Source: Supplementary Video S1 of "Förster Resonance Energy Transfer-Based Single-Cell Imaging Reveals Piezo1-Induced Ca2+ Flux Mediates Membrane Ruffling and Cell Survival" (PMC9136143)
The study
The authors use Yoda1, a chemical agonist of the mechanosensitive cation channel Piezo1, on cultured MCF-7 human breast cancer cells, and use live single-cell fluorescence imaging to study calcium, signalling and movement of the cell edge.

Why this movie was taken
It is the control of a set of seven movies; the others vary Piezo1 level, external calcium, Rac1 or RhoA. One cell expresses GFP-cortactin (shown in grey), which the authors use as a marker of membrane ruffling. Cells were serum-starved for 6 h and imaged at 37°C on a Leica THUNDER microscope. The frames are labelled "1. Control", and "+ Yoda1" is printed in the last frame. The paper describes its control as 0.2% DMSO, while the video legend says "after Yoda1 treatment", so it is unclear what this cell received. The clock runs from 00:00:00 to 00:31:00, read here as h:min:s (31 min, about 30 s per distinct frame). No scale bar.

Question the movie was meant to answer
How do the cell edge and the GFP-cortactin signal behave over time in the control condition, and is there any difference once the "+ Yoda1" label appears?

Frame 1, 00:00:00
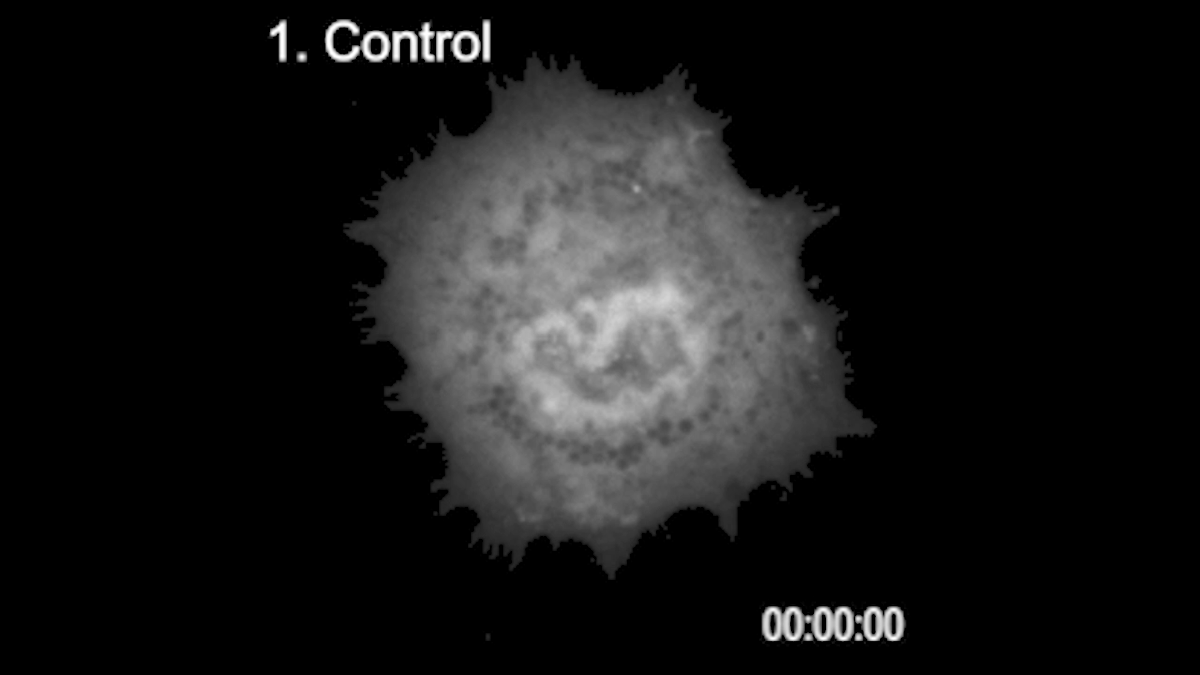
This MCF-7 cell reports its branched-actin machinery through GFP-cortactin, a protein that binds F-actin and the Arp2/3 complex and stabilises new branches. In other cells, active Rac1 drives Arp2/3 through the WAVE complex and draws cortactin from the cytosol to the cell margin, where branched actin pushes out lamellipodia that can fold back as ruffles. RhoA mainly drives contractility, and Piezo1 could influence both by admitting calcium. This control asks how much the edge moves and recruits cortactin without those manipulations, although whether the cell received DMSO or Yoda1 is unclear.

The cell now looks well spread and quiet, as expected after serum starvation, which lowers growth-factor drive to Rac1. Cortactin is mostly cytosolic and brightest around a dimmer, indented region that is probably the nucleus; greater cell thickness there may add to the signal. Small round organelles, perhaps lipid droplets or vacuoles, exclude it. The margin has no continuous cortactin-rich band, only a few short streaks and spots near one side. Concave arcs between spikes suggest a tensioned cortex held at adhesions, with the spikes being retraction fibres or filopodia. The hard-cut background may hide very thin lamella. One frame cannot show whether the edge is moving.

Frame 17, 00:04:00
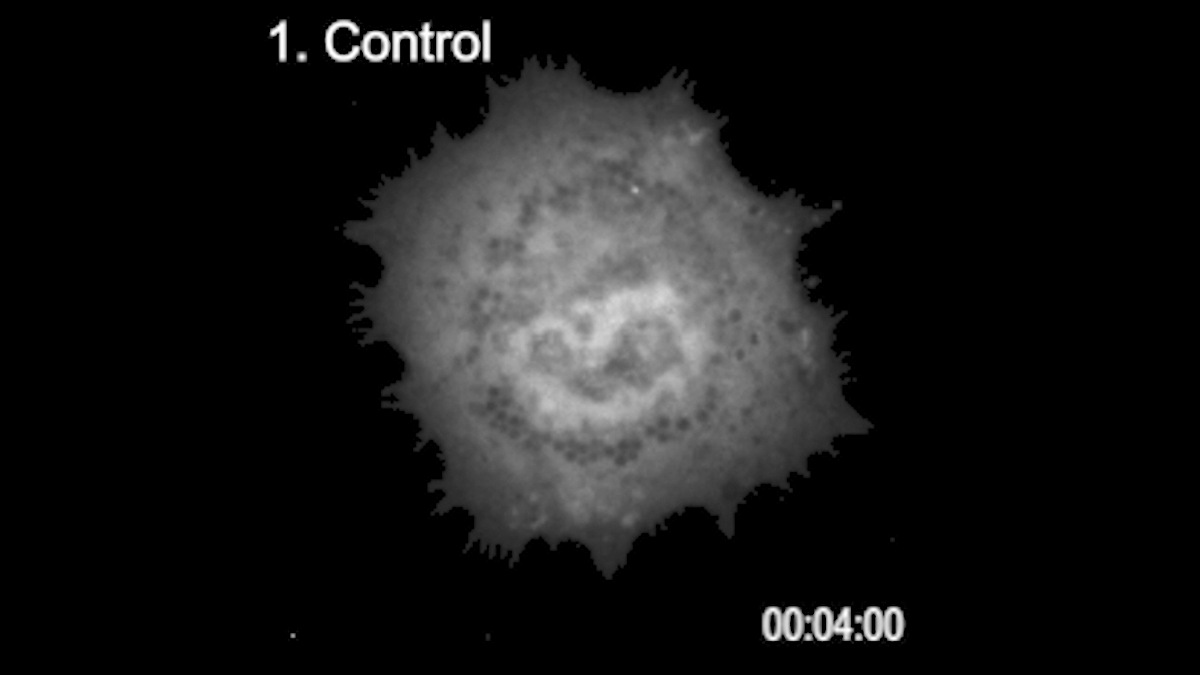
The cell keeps its edge almost fixed over these four minutes, so protrusion and retraction are either nearly balanced or both weak. The major spikes and the concave arcs between them stay in place, apart from one arc whose notch becomes slightly shallower, a change small enough that the background cut-off could contribute. Filopodia in many cells grow and shrink within minutes, so this persistence favours anchored retraction fibres for the larger spikes, with adhesions probably holding the cortex under steady tension.

Cortactin still forms no continuous marginal band. Only the short streaks and spots just inside the edge change shape, which probably reflects small, local turnover of branched actin rather than a ruffle travelling along the margin. The perinuclear cortactin pattern and the organelles around it largely keep their arrangement. This low activity fits weak Rac1–Arp2/3 drive after starvation, but cortactin does not measure Rac1 or calcium directly.

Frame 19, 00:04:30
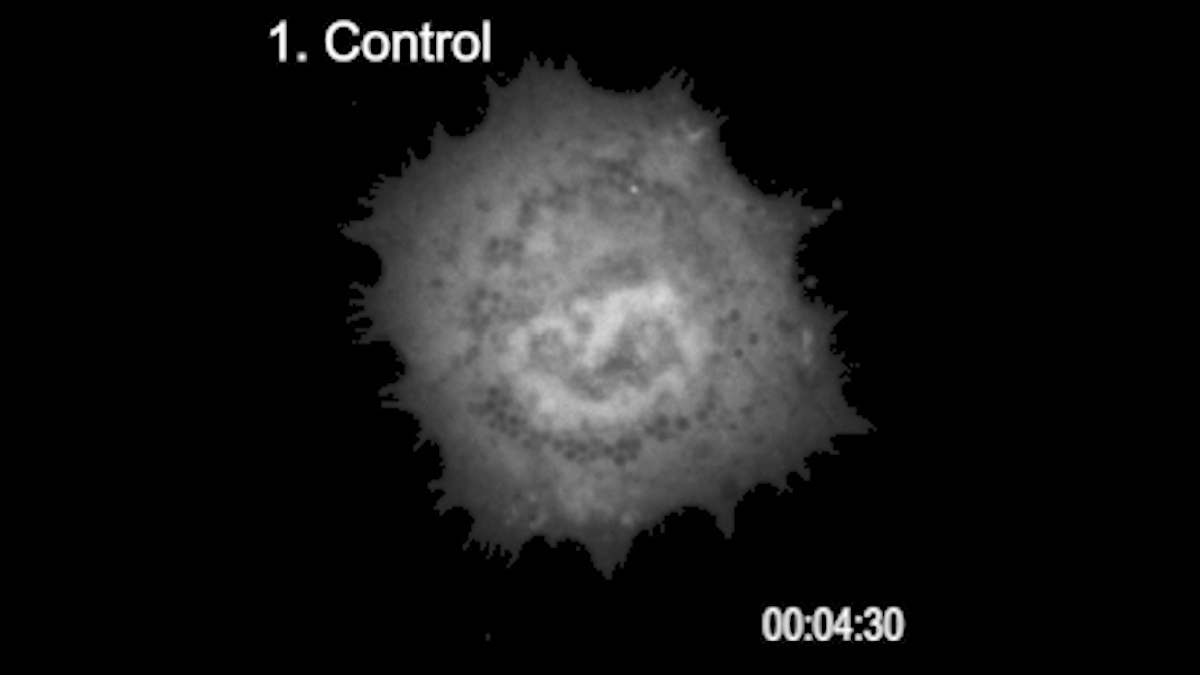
The cell holds its edge through this further 30 s: the large spikes keep their bases and tips, and the arcs between them neither fill in nor deepen. Only the finest bristles differ, by amounts the background cut-off could produce. Lamellipodia and ruffles in many cells move visibly within half a minute, so the lack of an advancing margin or cortactin band again argues for weak branched-actin drive here, with adhesions probably bearing a steady cortical pull.

Cortactin turnover remains local. The streak just inside the margin on the side of the small detached-looking spots becomes a little longer and broader without travelling, which could be a small actin-rich fold or patch remodelling in place. Several round organelles on that side fade while the perinuclear clusters stay put; they may have moved in depth, though a slight focus shift would look the same. Nothing here suggests a cell-wide response.

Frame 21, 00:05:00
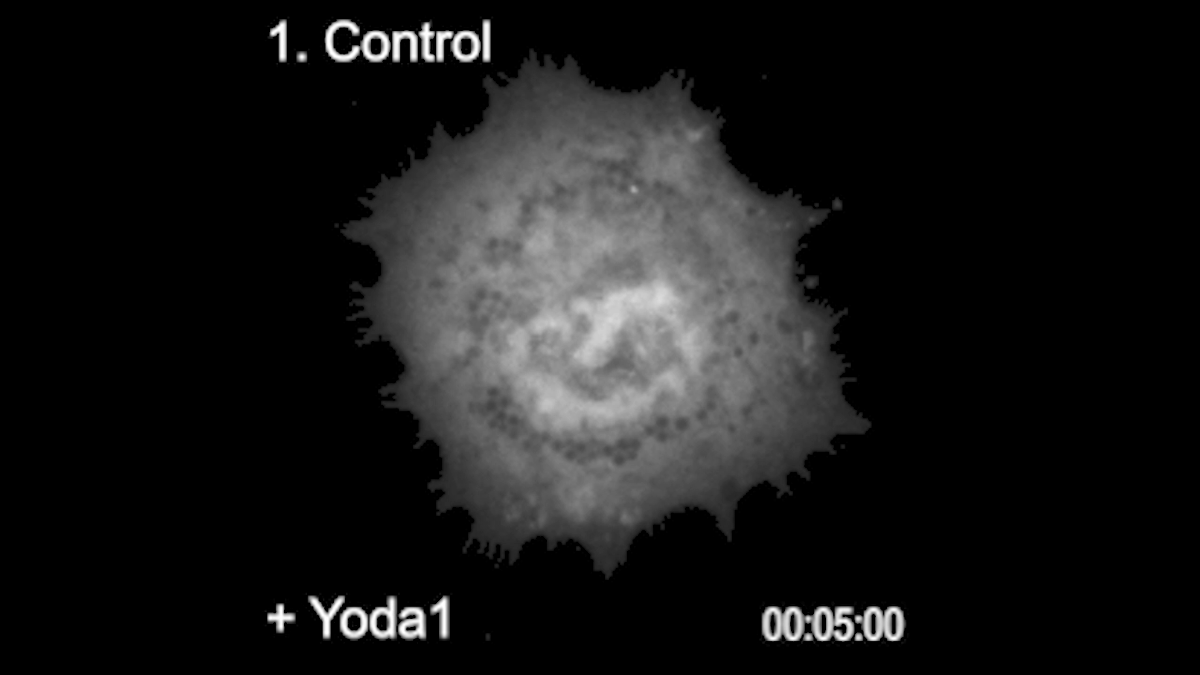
The cell shows no clear edge response as the "+ Yoda1" label appears. Its large spikes keep their bases and its concave arcs neither fill nor deepen by more than a fraction of a percent of the cell's width, so adhesions and cortical tension probably still hold the margin as before. In other cells Yoda1 can raise calcium through Piezo1 within seconds to a minute, while actin remodelling needs further signalling steps. One frame at the moment of labelling is therefore too early to judge a response, even if this cell received the agonist rather than DMSO.

Cortactin still does not gather into a marginal band. The V-shaped streak inside the margin loses one arm while the other stays just as bright, and the streak near the detached-looking spots loses a little contrast but remains distinct; small actin-rich folds are probably remodelling in place. The cortactin-rich strip across the probable nuclear region, which looped around a small round body earlier, now runs straighter and fuller, although a small focus change could contribute. These five minutes provide a quiet baseline for what follows.

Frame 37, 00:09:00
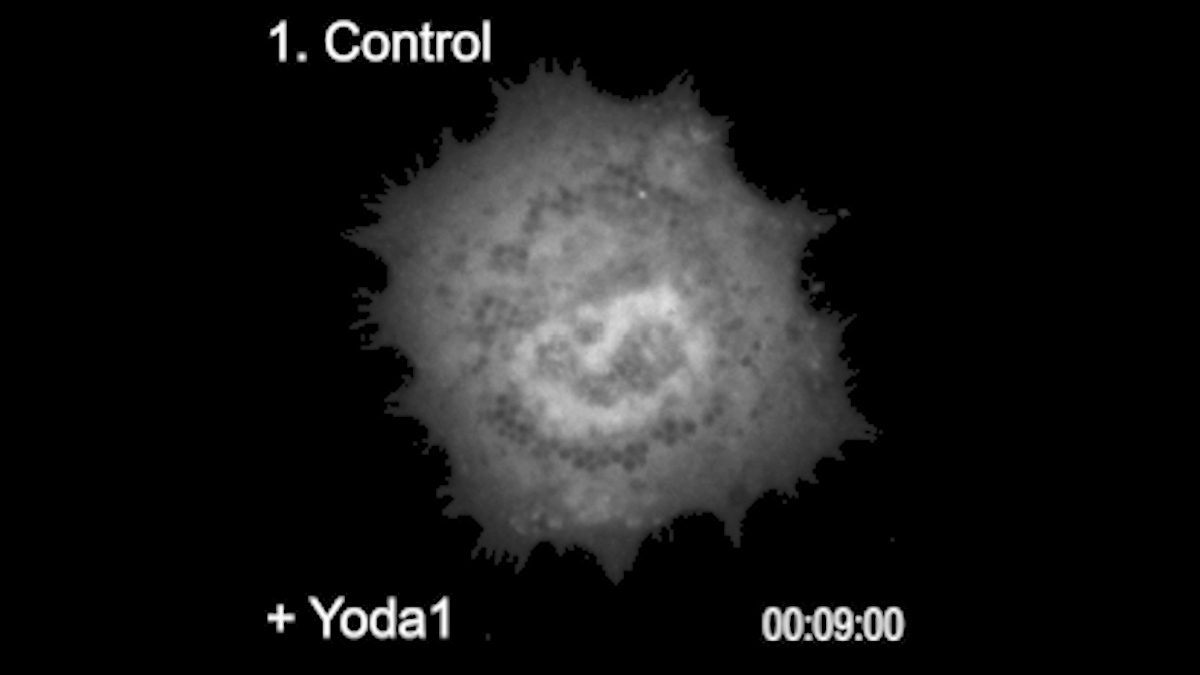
The cell still mounts no ruffling response four minutes after the label appears. No cortactin-rich band forms at the margin and no lamella advances, so adhesions and cortical tension probably still outweigh protrusive actin assembly. The spikes and organelles shift together by nearly the same small amount, which fits stage drift better than migration. With that drift removed, the arcs on the spot-bearing side and on the flank beside the large spike opposite have begun to draw in, by about 0.5% of the cell's width, while the rest of the margin holds. This could mean the cell received DMSO, or that any Piezo1 calcium entry has been too weak or slow to engage Rac1 and Arp2/3; cortactin alone cannot tell these apart.

The inner changes come mostly between about 5:30 and 7:00. The perinuclear cortactin strip hooks around the round, dim body again, much as it did in the first minutes, and the dim region beside it becomes broader and more mottled. Meanwhile the streak near the detached-looking spots splits and fades. Nuclear or organelle movement and disassembly of a small actin fold could explain these, but their shared timing also fits a focus shift.

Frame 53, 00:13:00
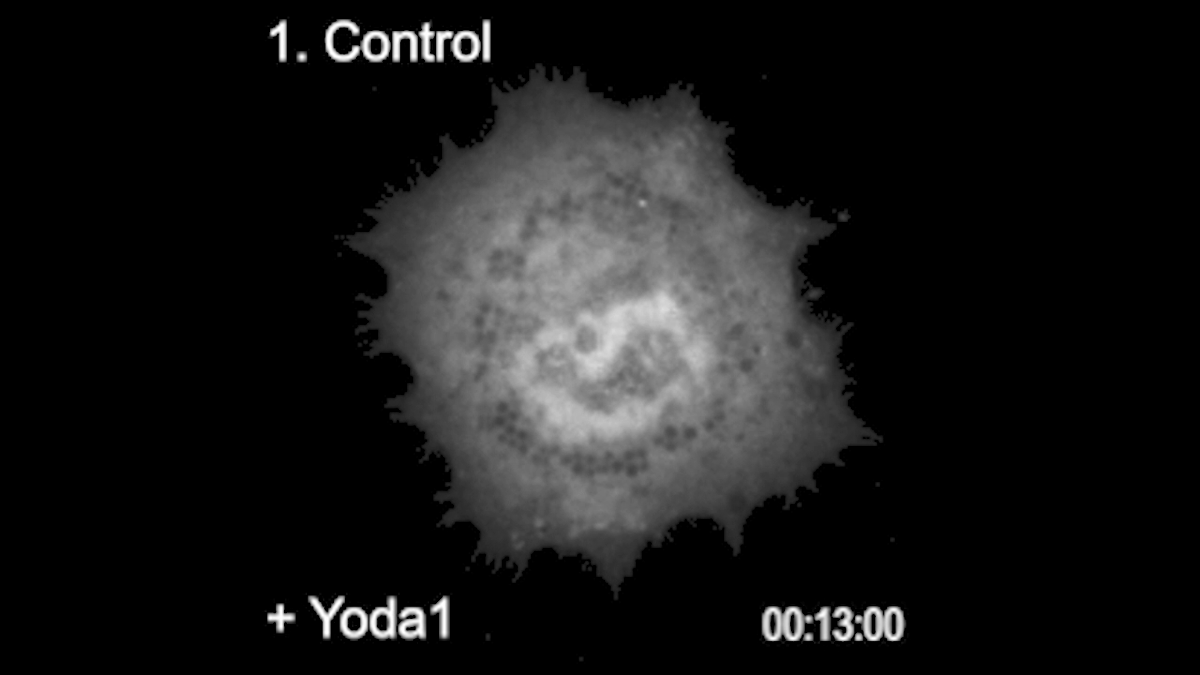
The cell still does not ruffle eight minutes after the label appears, and cortactin builds no sustained marginal band. Its spikes stay anchored, but the arc on the spot-bearing side keeps drawing in slowly and now lies about 1% of the cell's width inside its baseline, so cortical pull probably slightly exceeds weak protrusion there. By this time the companion cell of the set labelled as given Yoda1 has spread by more than a tenth of its area, so a comparable Rac1–Arp2/3 response is absent here, although calcium entry without ruffling cannot be excluded.

Cortactin changes only locally. The V-shaped streak near the upper margin breaks into spots and fades, while a faint, interrupted streak inside the opposite margin changes contrast without advancing, which fits small actin structures turning over in place. The round body hooked by the perinuclear cortactin strip becomes better defined, as do a few round organelles toward the spot-bearing side, while the row of organelles below the nucleus straightens slightly. These could be vacuoles or droplets shifting within the cytoplasm, but a slight focus change would also sharpen them. The strip keeps its hook, so its return was not a passing flicker.

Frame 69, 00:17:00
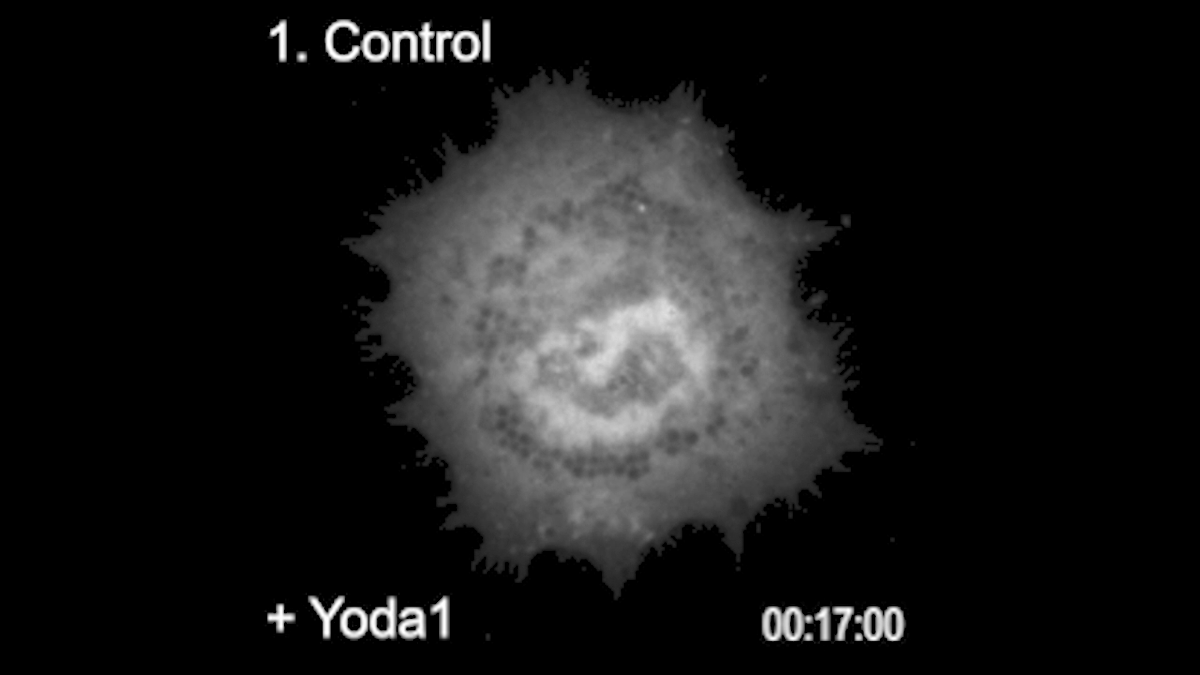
The cell retracts slowly along its spot-bearing side but remains non-ruffling twelve minutes after the label appears. The arc there now lies nearly 2% of the cell's width inside its baseline, while the main spike tips keep their places, apart from a drift shared with the organelles. Fine bristles stand out separately beyond that receding margin and point outward from it, as retraction fibres do. In fibroblasts, retracting edges likewise lose their lamellipodial network and leave retraction fibres [PMC4766498]. The brighter cytoplasm withdraws along with the faint edge, so dimming at the background cut-off is not enough to explain it. A late, sustained Rac1–Arp2/3 response looks increasingly unlikely in this cell.

Cortactin turns over only in place: the faint streak inside the margin above the lowest spike breaks into scattered spots and never advances, as expected of small actin patches assembling and disassembling. The round body hooked by the perinuclear strip becomes mottled and less distinct, so its sharpening in the previous note was not lasting. It probably shifts in depth or the focus fluctuates, whereas the organelle row beneath the probable nucleus and the strip's curve persist.

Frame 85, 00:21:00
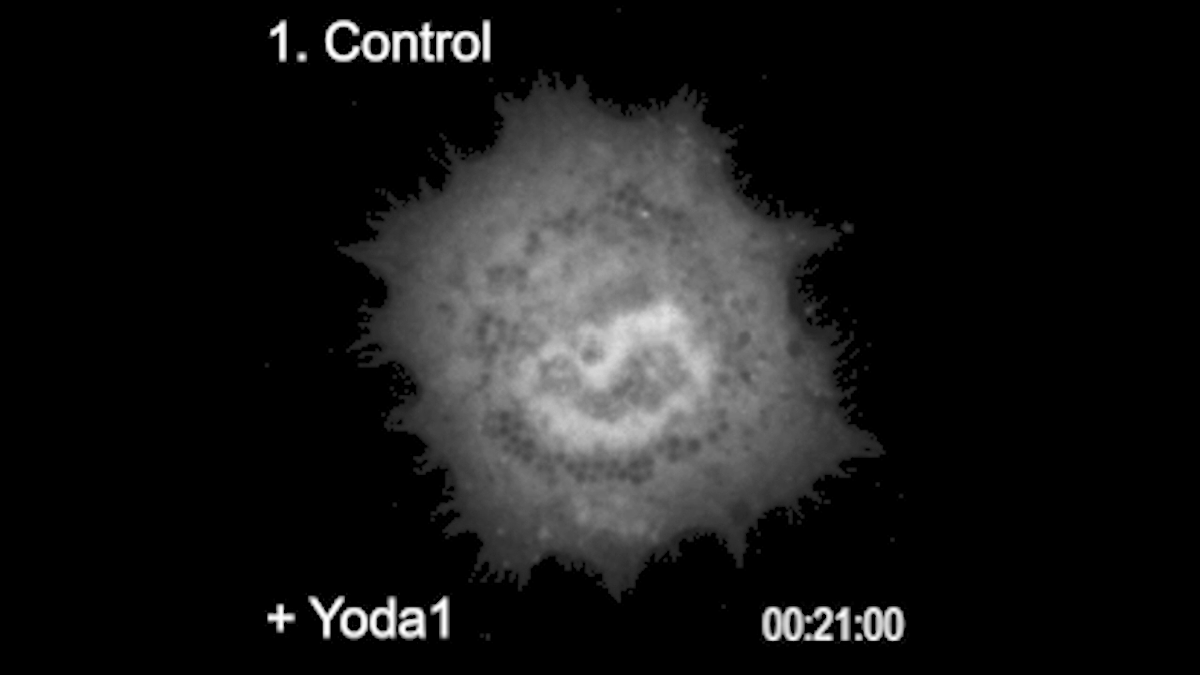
The cell continues to draw in its spot-bearing side sixteen minutes after the label appears, and this is the clearest edge movement so far. The arc retreats at about 0.2% of the cell's width per minute until about 20:00 and then nearly stops, some 2.5% inside its baseline. The spike tips on either side stay anchored, and fine fibres span the ground the margin has left, so adhesions probably hold there while the cortex contracts or the local lamella fails to be renewed. No cortactin-rich band or advancing lamella forms. The fringe is more finely frayed around much of the margin, but the cell's overall cortactin signal has not fallen, so bleaching does not explain it.

Near the lowest spike, the discrete cortactin spots lose contrast within a diffuse patch that stays in place, probably as small actin assemblies turn over. The round body hooked by the perinuclear strip regains a clear outline by about 19:30, while the streaks in the neighbouring dim region give way to mottling. This reversibility fits a vacuole-like body moving in depth, or focus fluctuation, better than its formation or loss.

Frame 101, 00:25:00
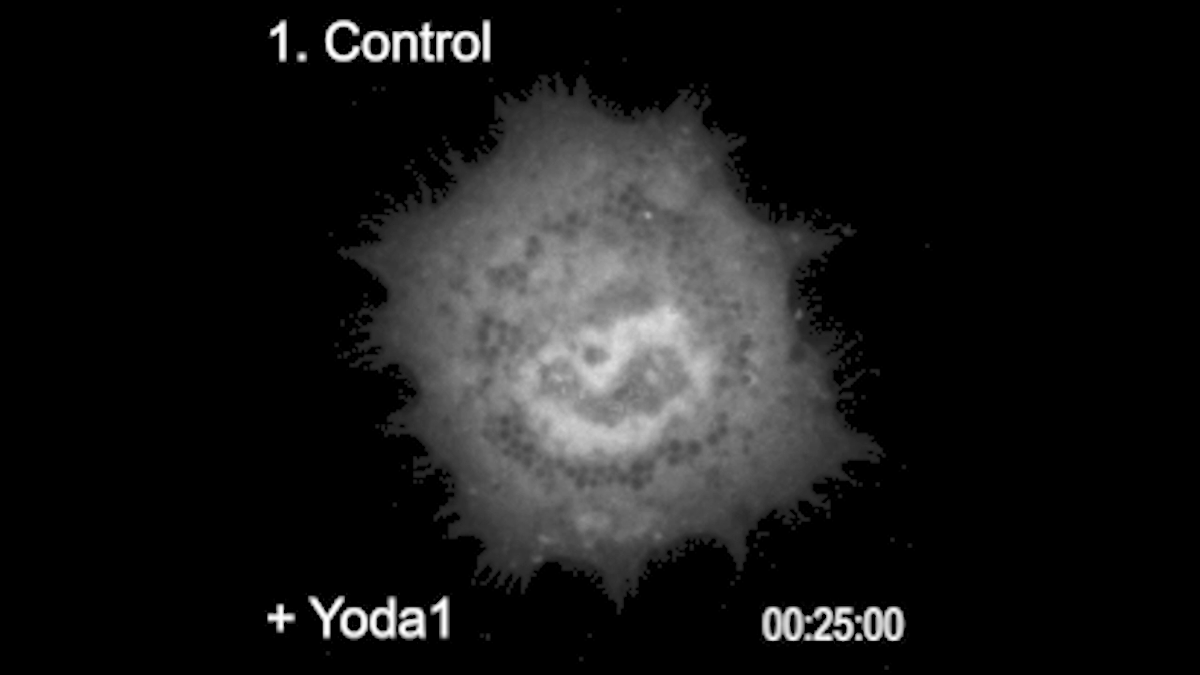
The cell now retracts on a second flank, beside the large spike opposite the spot-bearing side, twenty minutes after the label appears. That margin roughly doubles its retreat between 21:00 and 25:00, to about 2.4% of the cell's width, while the spot-bearing side nearly pauses. No cortactin-rich marginal band or advancing lamella forms, so this remains slow local withdrawal between anchored spikes. The fringe beyond both flanks consists of radial fibres that mostly persist from minute to minute, as retraction fibres would and random noise would not. A slowly rising background probably makes them easier to see, because the new specks outside the cell sit at fixed camera positions.

One of the detached-looking spots, previously just outside the margin, now lies against it and brightens around 24:00–25:00; it could be an adhesion- or vesicle-associated cortactin patch met by the changing edge. The diffuse patch between the upper organelles and the nearby margin, present since the start, takes on a clearer oval outline from about 22:00. Organelles beside the probable nucleus, toward the spot-bearing side, become clearer, while the round body briefly turns mottled and then compact and dark again, which fits movement in depth or focus fluctuation.

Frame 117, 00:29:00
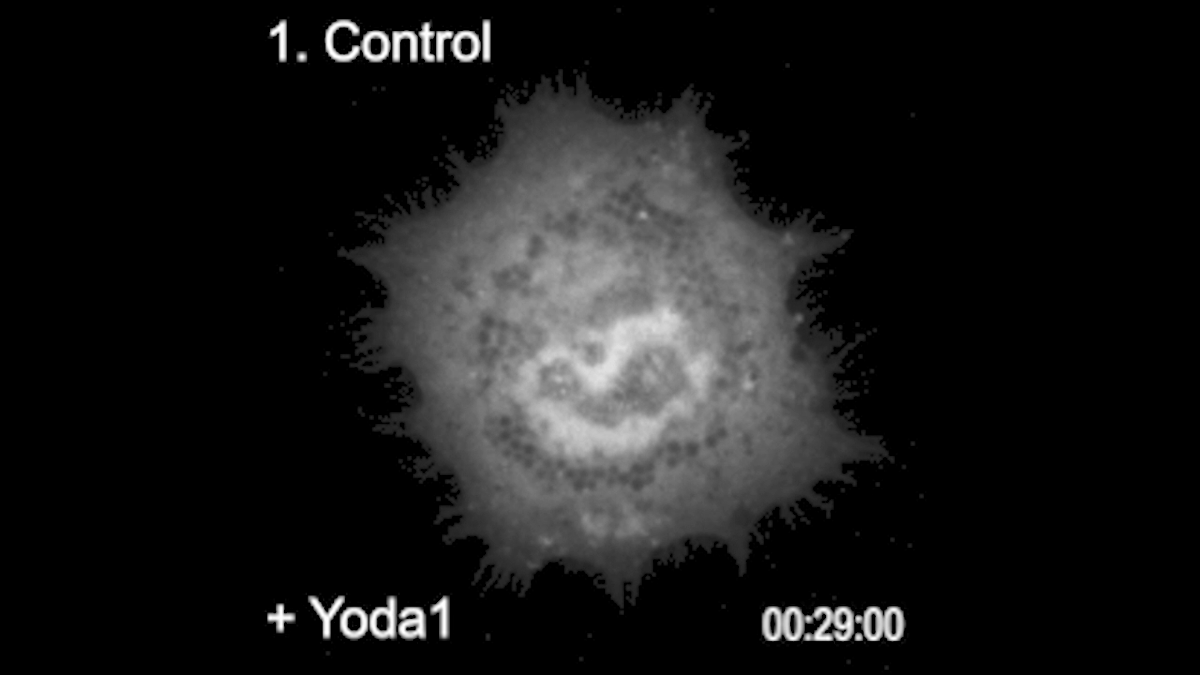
The cell stays non-ruffling twenty-four minutes after the label appears while its two retracting flanks edge inward a little further, to about 3% of the cell's width on each. Its spikes remain anchored, the retraction-fibre fringe persists, and no cortactin-rich band or lamella advances, so adhesion and cortical tension probably still outweigh weak branched-actin assembly.

Cortactin does change at two small sites. Among the organelles beside the probable nucleus, on the spot-bearing side, a faint curved spot hugging a dark round organelle brightens from about 26:00 into a compact, irregular focus and stays there. In other cells the WASH complex drives Arp2/3 actin assembly on endosomes [PMC3380866], so this could be a vesicle gaining an actin coat, although a small dorsal fold or protein aggregate would look similar. The spot lying against the receding margin dims around 26:00–27:00 and brightens again by 29:00. The oval patch near the upper margin breaks into spots and mottling, and the patch above the lowest spike becomes more uneven, both without advancing, as expected of local actin turnover. The round body loses definition again, continuing its reversible behaviour.

